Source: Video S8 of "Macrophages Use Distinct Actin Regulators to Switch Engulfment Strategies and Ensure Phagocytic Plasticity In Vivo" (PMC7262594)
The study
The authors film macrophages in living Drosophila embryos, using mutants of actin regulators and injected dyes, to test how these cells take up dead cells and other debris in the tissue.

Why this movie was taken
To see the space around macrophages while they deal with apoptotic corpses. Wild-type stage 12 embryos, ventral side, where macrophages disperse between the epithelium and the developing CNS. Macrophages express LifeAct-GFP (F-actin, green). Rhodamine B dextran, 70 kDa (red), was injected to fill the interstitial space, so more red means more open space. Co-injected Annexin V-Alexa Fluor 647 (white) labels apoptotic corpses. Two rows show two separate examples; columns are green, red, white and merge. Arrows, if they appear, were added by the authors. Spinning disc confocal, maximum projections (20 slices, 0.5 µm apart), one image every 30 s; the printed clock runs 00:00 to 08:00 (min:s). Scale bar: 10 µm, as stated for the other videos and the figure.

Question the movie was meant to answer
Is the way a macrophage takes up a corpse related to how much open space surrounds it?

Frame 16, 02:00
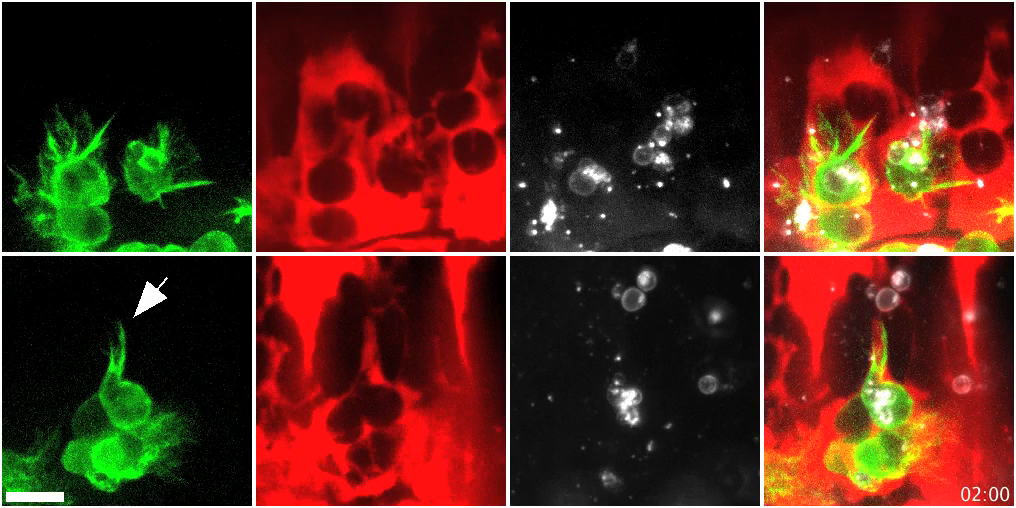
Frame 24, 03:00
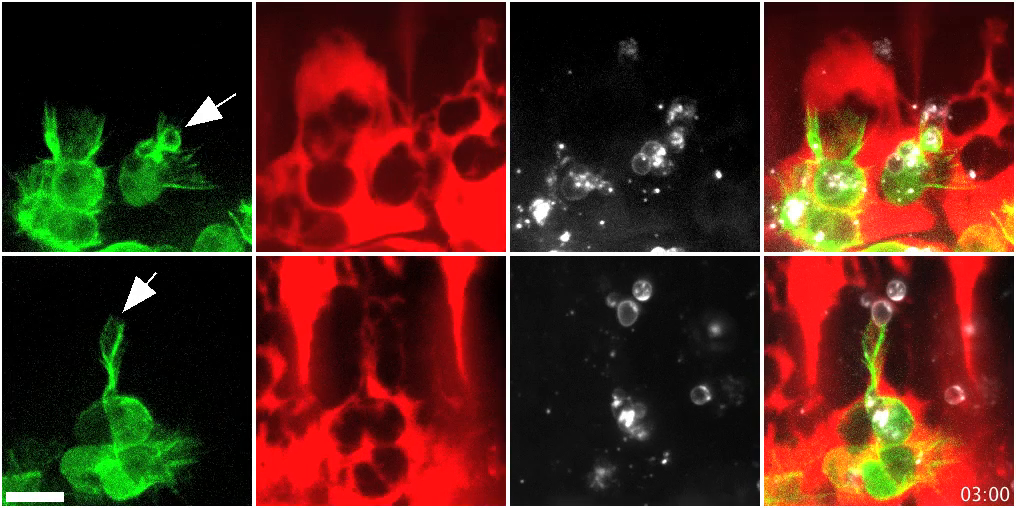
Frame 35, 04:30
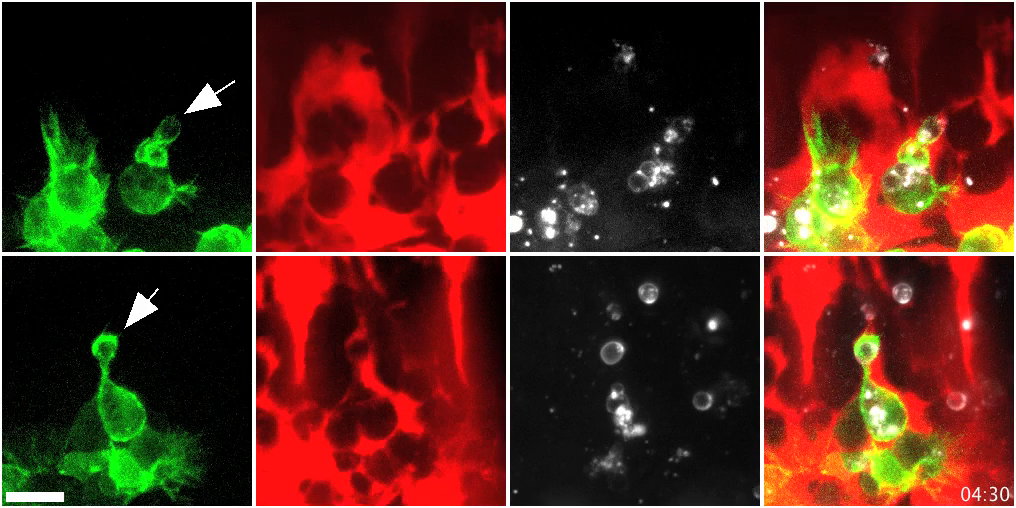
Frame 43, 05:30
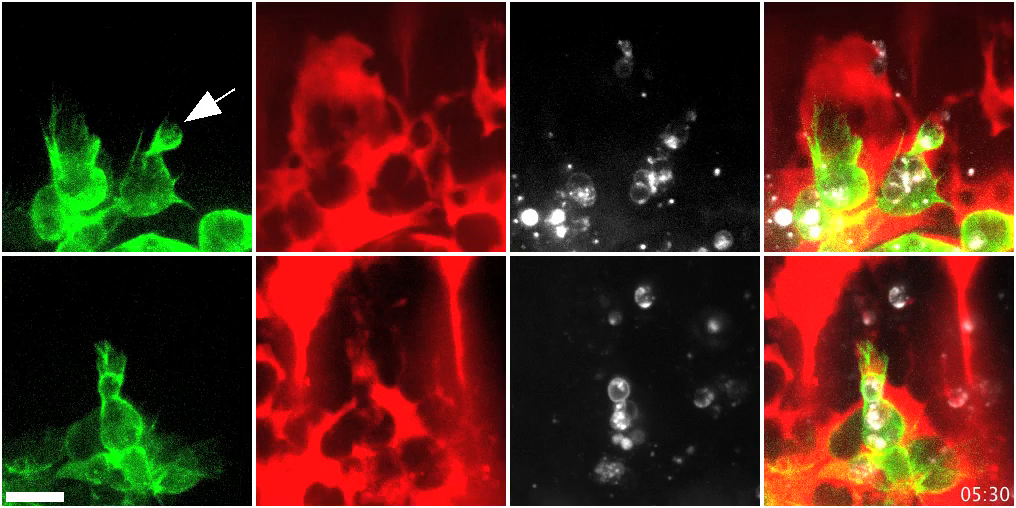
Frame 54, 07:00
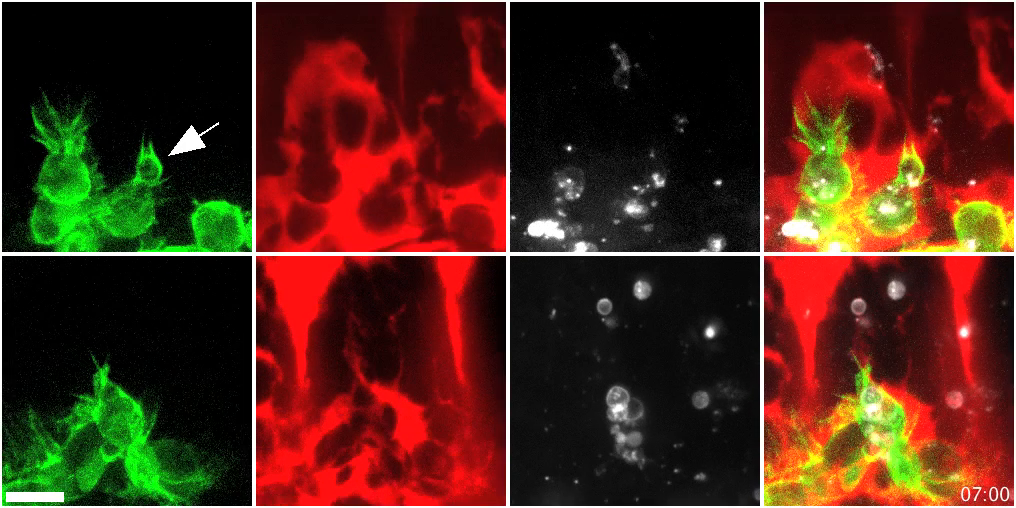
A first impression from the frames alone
The macrophage sends new actin spikes past its cup while the corpse is still being hauled in. Seen: the corpse ring travels toward the body from frame 31 to 43. By frames 40-49 a spiky actin fan projects beyond it into the seam just vacated. A simple retracting stalk should lose its distal protrusion, so retrieval and forward search overlap in one process. The upper cup also carries distal spikes at frame 54 as it reaches its cell. Inference: the distal cup rim may be recycled as a new leading edge, with polymerisation and contraction separated within a few micrometres. Alternatively, the spikes belong to membrane lying above or below the cup.

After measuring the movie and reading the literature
Corpse slides inward while its protrusion stays out
As a fly macrophage reels in a dead cell through a narrow gap, the corpse moves inward about two and a half times faster than the protrusion's tip retreats, leaving a spiky actin fan beyond it; during that haul the tip does not push forward, although in one event in a sister movie a tip does grow outward while a captured target moves in.

What could not be tested comes first: whether the distal spikes are freshly polymerised. That needs photobleaching or a reporter in this cell, and the intensity evidence is mixed.

In a tight seam the leading macrophage encloses a corpse at the end of a long process and hauls it in, and a spiky actin fan lies beyond the corpse as it comes. The file has 17 distinct time points, so the episode rests on five images. From 04:00 to 05:30 the corpse moves 8.4 um inward while the actin tip retreats only 3.4 um, and the actin beyond the corpse lengthens from 1.7 to 6.7 um. Bystander corpses shift by at most 3 px. This is one measured event; the upper cell shows distal spikes by eye.

The words 'sends new spikes past its cup' are only partly right. After frame 28 the tip recedes at every step, at four thresholds from frame 28 to 54, and 9-14% of the fan's pixels were dark in the previous image. By 08:00 one thin strand remains. So the fan does not become a lasting leading edge. Earlier, between frames 24 and 28, the rim does move out 5 px while the corpse moves in, as it closes over it. Against a purely passive sleeve, green signal around cup and fan rises by half from frame 31 to 40; stalk actin moving in or new assembly could explain this.

By eye about 6 of 8 retrievals in four movies show actin beyond an incoming corpse. Two do not: the last S5 retrieval and the lower S7 cup. These include wild-type, scar and slit macrophages, too few to compare. Outward tip growth during retrieval is clear in 1 of 3 measured events: in S5 the tip grows about 1.9 um while the target moves about 2.8 um inward in one minute after drift removal, and then encloses another.

The paper already says debris is drawn down the shaft, and its figures show persisting shafts and serial cups. Its schematics place the cup at the very end, with nothing beyond, and it plots no tip against cargo. Microglia engulfing one neuron at a time and engulfment favoured near an active site are related but different. I judge this a real, modest detail of a described behaviour.

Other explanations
1. Fresh assembly at the distal rim making a new leading edge (first reader): about 30% that there is substantial fresh assembly, about 10% that it becomes a leading edge. For: distal green rises about ninefold and cup-plus-fan total rises. Against a leading edge: the tip recedes at every step after frame 28 and the fan is nearly gone at frame 61.
2. Spikes from another cell or depth: about 8%. Against: continuous with cup walls and stalk in every image. Maximum projection cannot exclude it for single spikes.
3. Drift or imaging artefact: about 2%. Bystanders are still.
4. Ordinary cup closure: explains the rim passing over the corpse at frames 24-28, but not 6.7 um of actin beyond the enclosed corpse at frame 43.

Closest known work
Nearest: PMC7262594 (source, opened). Same: debris drawn down a persisting phagocytic filopod, cups in series in figures. Left as new: the measured difference between corpse and tip motion in wild type, the distal fan, and one event with opposite motions.
PMC9674339 (passages opened): zebrafish microglia engulf one neuron at a time through branches, limited by the centrosome; different branches and microtubule based.
PMC13117700 (passages opened): in vitro needles; ongoing engulfment favours engulfment nearby and suppresses it elsewhere; no cargo moving down a process.
PMC3791455 (abstract only): filopodia hold bacteria while a lamellipodium protrudes; no corpse transport.
PMC7612538 (abstract opening only): tracks corpse clearance in fly embryos.

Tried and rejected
Phase correlation of dextran for drift locked onto panel edges; replaced by bystander corpses. First S5 tip finder hit the border; replaced. S5 ring detector misfired at frame 19, ignored. One S5 drift patch (80,35) gave poor matches (0.51-0.83) and was dropped. My first claim that total process actin is level, hence no new actin, is withdrawn: a window that follows the corpse shows a rise. My claim that the tip 'never advances after capture' is narrowed to after frame 28.

